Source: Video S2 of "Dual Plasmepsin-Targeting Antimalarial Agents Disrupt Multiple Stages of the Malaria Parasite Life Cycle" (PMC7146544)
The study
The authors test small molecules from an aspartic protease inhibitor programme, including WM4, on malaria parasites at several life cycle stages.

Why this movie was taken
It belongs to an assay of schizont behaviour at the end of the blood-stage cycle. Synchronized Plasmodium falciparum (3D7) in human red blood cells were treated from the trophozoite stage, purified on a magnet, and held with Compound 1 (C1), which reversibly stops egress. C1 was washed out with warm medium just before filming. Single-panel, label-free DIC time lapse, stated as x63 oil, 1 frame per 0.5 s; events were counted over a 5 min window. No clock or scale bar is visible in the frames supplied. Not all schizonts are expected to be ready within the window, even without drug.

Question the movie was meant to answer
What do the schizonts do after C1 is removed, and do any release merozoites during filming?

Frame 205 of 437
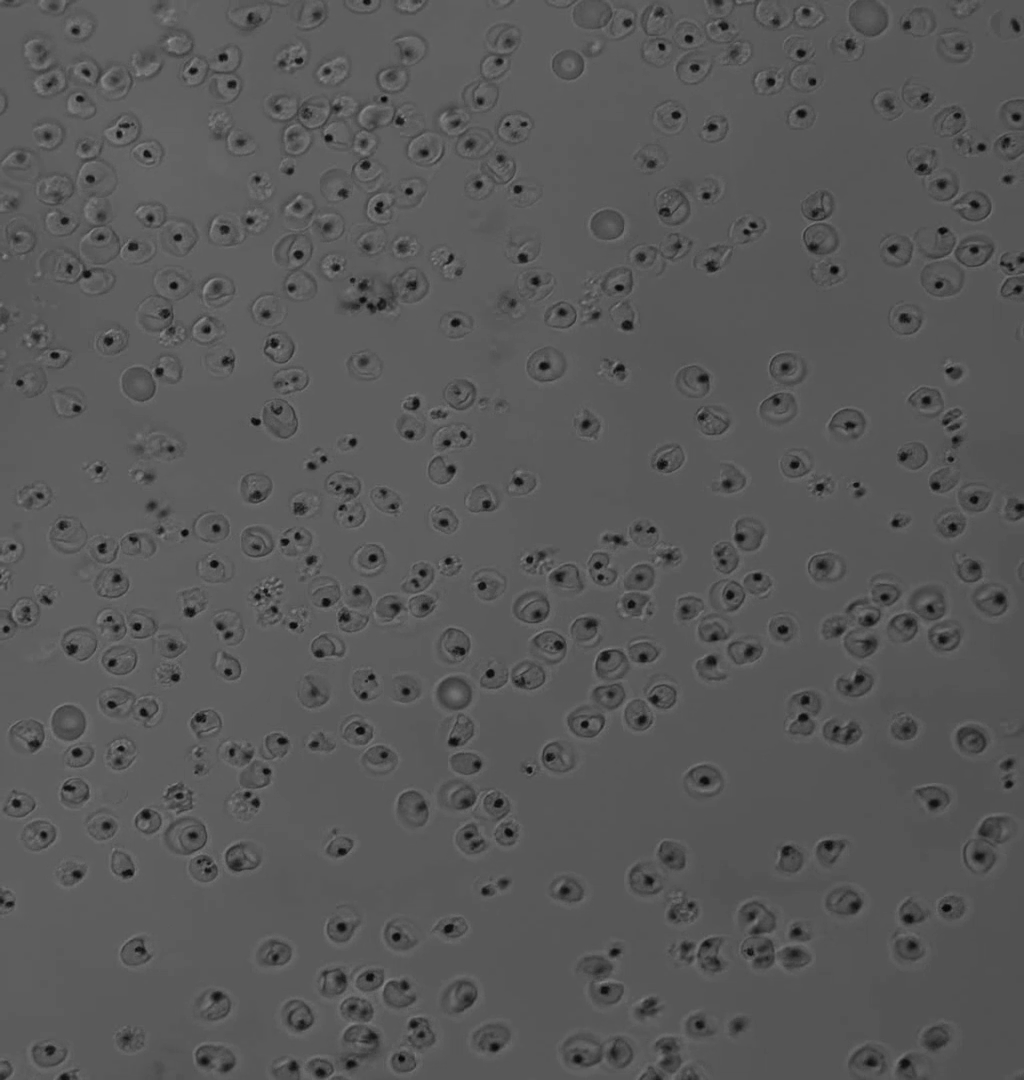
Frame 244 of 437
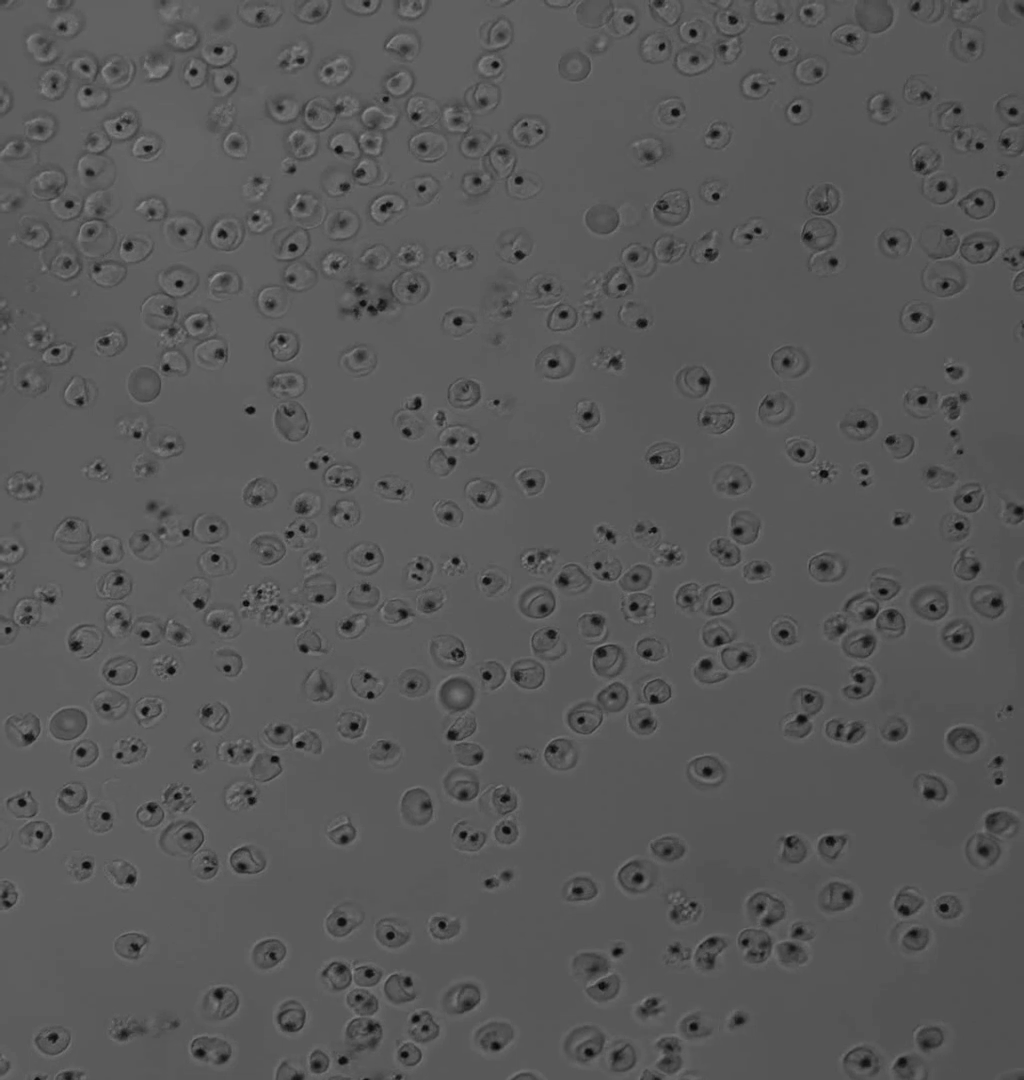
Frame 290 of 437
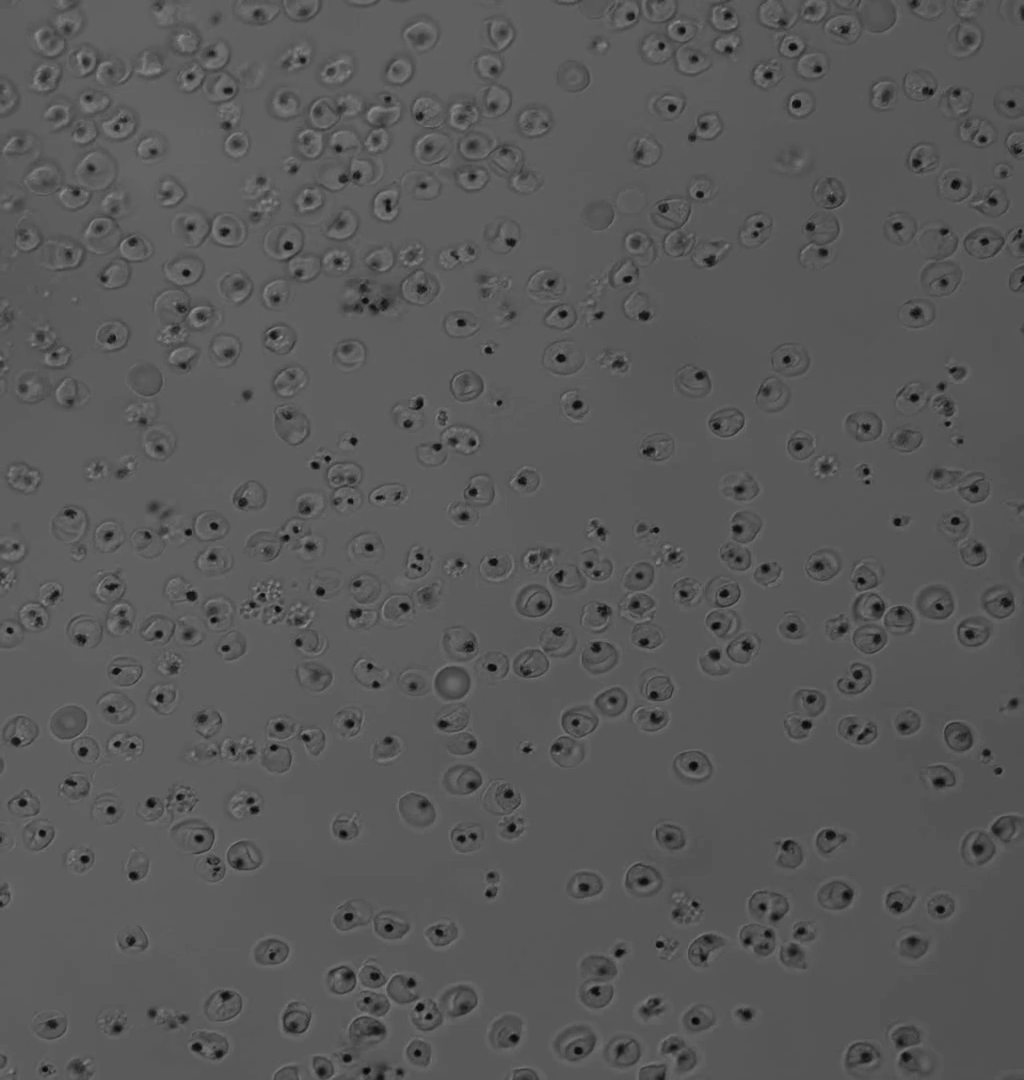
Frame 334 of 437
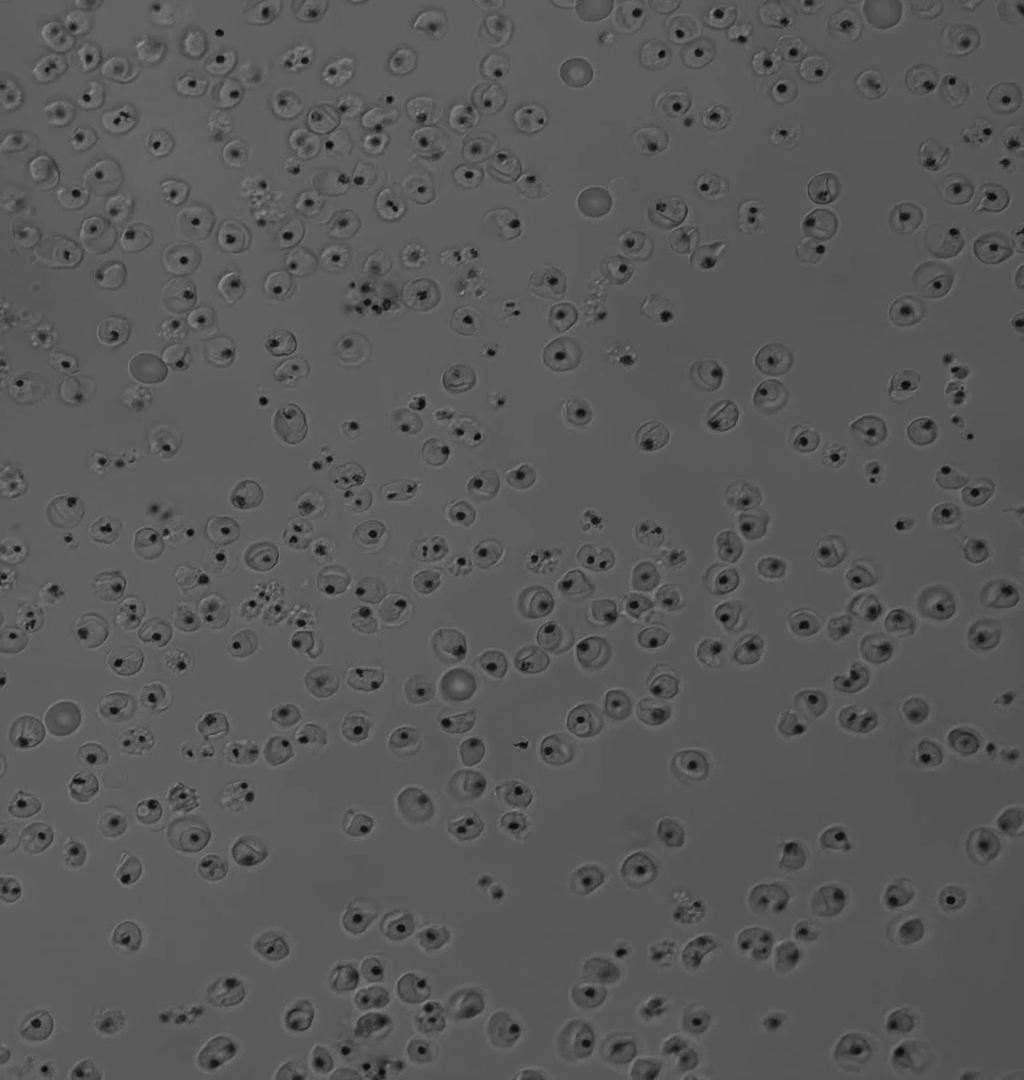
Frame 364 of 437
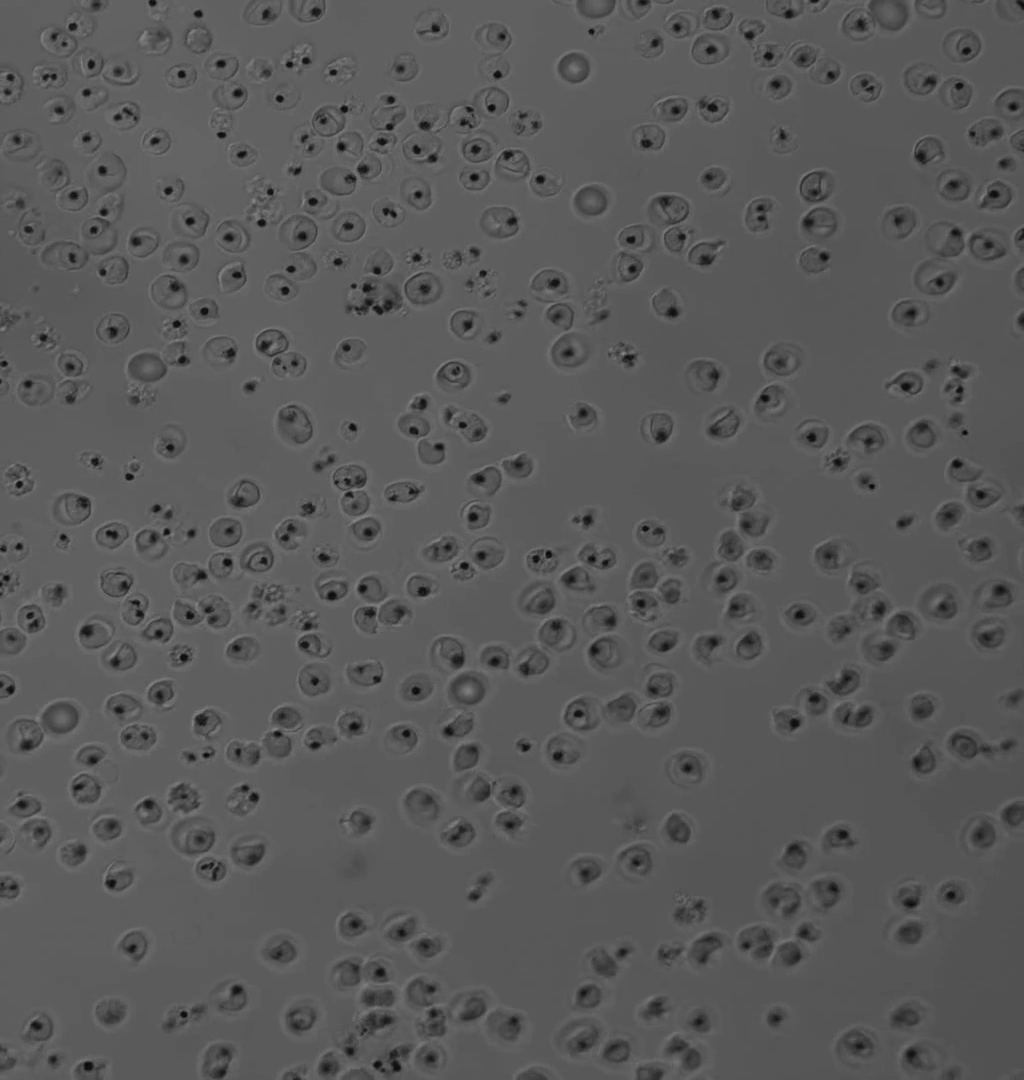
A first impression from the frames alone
A merozoite brood leaves its haemozoin slowly and then stays as a loose mass. Seen (as tracked in the notes): a compact group separates from its pigment over roughly 10 s, spreads to about one and a half cell widths over the next tens of seconds, and most granules stay together. Known: normal egress usually scatters merozoites within about a second of host rupture. Inference: this may be release uncoupled from dispersal, with merozoites freed from the residual body but still joined by unprocessed surface proteins, host-membrane remnants or incomplete cytokinesis. It is the clearest kinetic anomaly in the file and hints that leaving the residual body and separating from siblings are distinct steps. Focus is soft and no host membrane was resolved beforehand, so it could also be an old exposed brood loosening.

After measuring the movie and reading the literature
Clumped malaria brood loosens slowly, also without drug
In one treated movie, one malaria brood that was already rosette-shaped shifts off its pigment and loosens over roughly 10-25 seconds without scattering, but one brood in the presumed no-drug movie opens into a similar lasting loose mass and another loosens slowly, so this single case is not evidence of a drug effect.

The question is whether one malaria brood under a plasmepsin X inhibitor left its pigment slowly and then failed to scatter, as if release and dispersal were uncoupled. The decisive tests, a host-membrane dye and a surface label in both arms, do not exist for this movie, so rupture and adhesion are untested. The count is one brood.

What is seen: the brood is already a rosette with granules visible and pigment at its edge from about frame 138, well before frame 258. Between frames 249 and 285 its pigment fades while the neighbour's pigment and the field hardly change, so it tilts or moves in depth. The mass shifts from about 8 to 20 pixels off the pigment and broadens from about 25 to 40 pixels by frames 309-321, in steps, while merging with its neighbour. These are hand readings. After refocus the pigment touches the mass again. "Stays as a loose mass" holds; "leaves its haemozoin" only partly.

Several measurements did not back the reading. Granule spread and spacing changed little, and the spread metric also missed a visible control burst. An automated pigment-to-granule distance fell rather than rose, in a contaminated window. Frame-difference peaks were no larger than those of unrelated cells.

The other movie is presumed to be the no-drug control from its many free merozoites. Of six hand-picked broods, two resemble the finding: H opens and stays a loose mass for at least 55 s, and D loosens gradually. Q is mixed, with one part scattering and the other staying a rosette; B stays a rosette; A and G burst within one to three frames. So slow loosening is not confined to the treated movie. Whether its frequency differs cannot be told from a chosen sample. A and G also start as rosettes, so I cannot say that the target's membrane was already gone.

Best explanation, about 60% and inferred: ordinary inefficient loosening of a brood jostled against its neighbour. Incomplete egress is about 20%, a mainly optical effect about 15%, drug-specific cohesion about 5%.

The source paper shows no visible egress bar at 20 nM WM4 (Figure 3G), and Supplementary Figure 7A models merozoites held inside an intact host membrane; neither mentions such a brood. Slow dispersal from membrane-held clusters is published for SERA5-null parasites, and conjoined egressed merozoites for actin-null ones. What is left as new is a single look-alike, of low interest.

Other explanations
1. True but incomplete egress during filming, with merozoites held by partly ruptured membranes (about 20%). For: extent grows after 282; resembles control H and SERA5-null broods. Against: no rupture resolved; paper plots no egress at this dose.
2. Mainly optical or 3D change, with rolling and overlap with the neighbour mimicking spread (about 15%). For: pigment defocus, merging, weak change in the automated spread and spacing. Against: still broad after refocus.
3. WM4-specific cohesion from unprocessed surface proteins, or incomplete cytokinesis (about 5%). For: unprocessed SERA5 accumulates under WM4. Against: 2 of 6 picked control broods behave similarly; n = 1; no marker; actin-null conjoined merozoites stay on the food vacuole.

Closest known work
Nearest: PMC5500368 (opened by passages). SERA5-null P. falciparum after C1/C2 washout rupture early; merozoites form clusters transiently held in partly ruptured membranes and disperse gradually over minutes, unlike explosive control egress. Same: washout, DIC, slow dispersal. Differs: gene deletion and documented rupture. Left as new here: only that one brood in a presumed WM4 movie looks alike, which the control also shows.
PMC5557482 (opened by passages): actin-1 knockout merozoites egress but stay conjoined to each other and the food vacuole; here most granules shift off the pigment.
PMC10113190 (opened by passages): PMX inhibitors, including WM4, block vacuole-membrane rupture.
PMC4608996 (opened by passages): inefficient MSP1 processing delays egress; no clump terms found.
PMC10128010 (keyword search, no matches): abstract only.
PMC11414934 (opened by keyword): nothing relevant.
PMC7146544: source, opened.

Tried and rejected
Granule spread and spacing: weak change, missed the visible burst of G, so neither for nor against. Pigment-to-granule centroid: fell rather than rose; contaminated window. Frame-difference abruptness: target peaks 3.8-4.7 robust sd, control A 3.9, G 4.8, D 3.6, Q 5.3, B 2.6, H 5.0, and an unrelated main-movie rosette 6.1 and cell 5.3; A's known burst was not in its top eight, so it does not discriminate. Free-particle count: main 5-13, mmc3 13-44 per frame, unvalidated; agrees with mmc3 being no-drug. First script failed on memory. Narrowed on recheck: Q was first called gradual, but one part of it scatters in steps. Other main-movie broods checked: a small one near (140,470) and a left-edge rosette near (40,335) that stays intact from 138 to 437; neither fits the description.

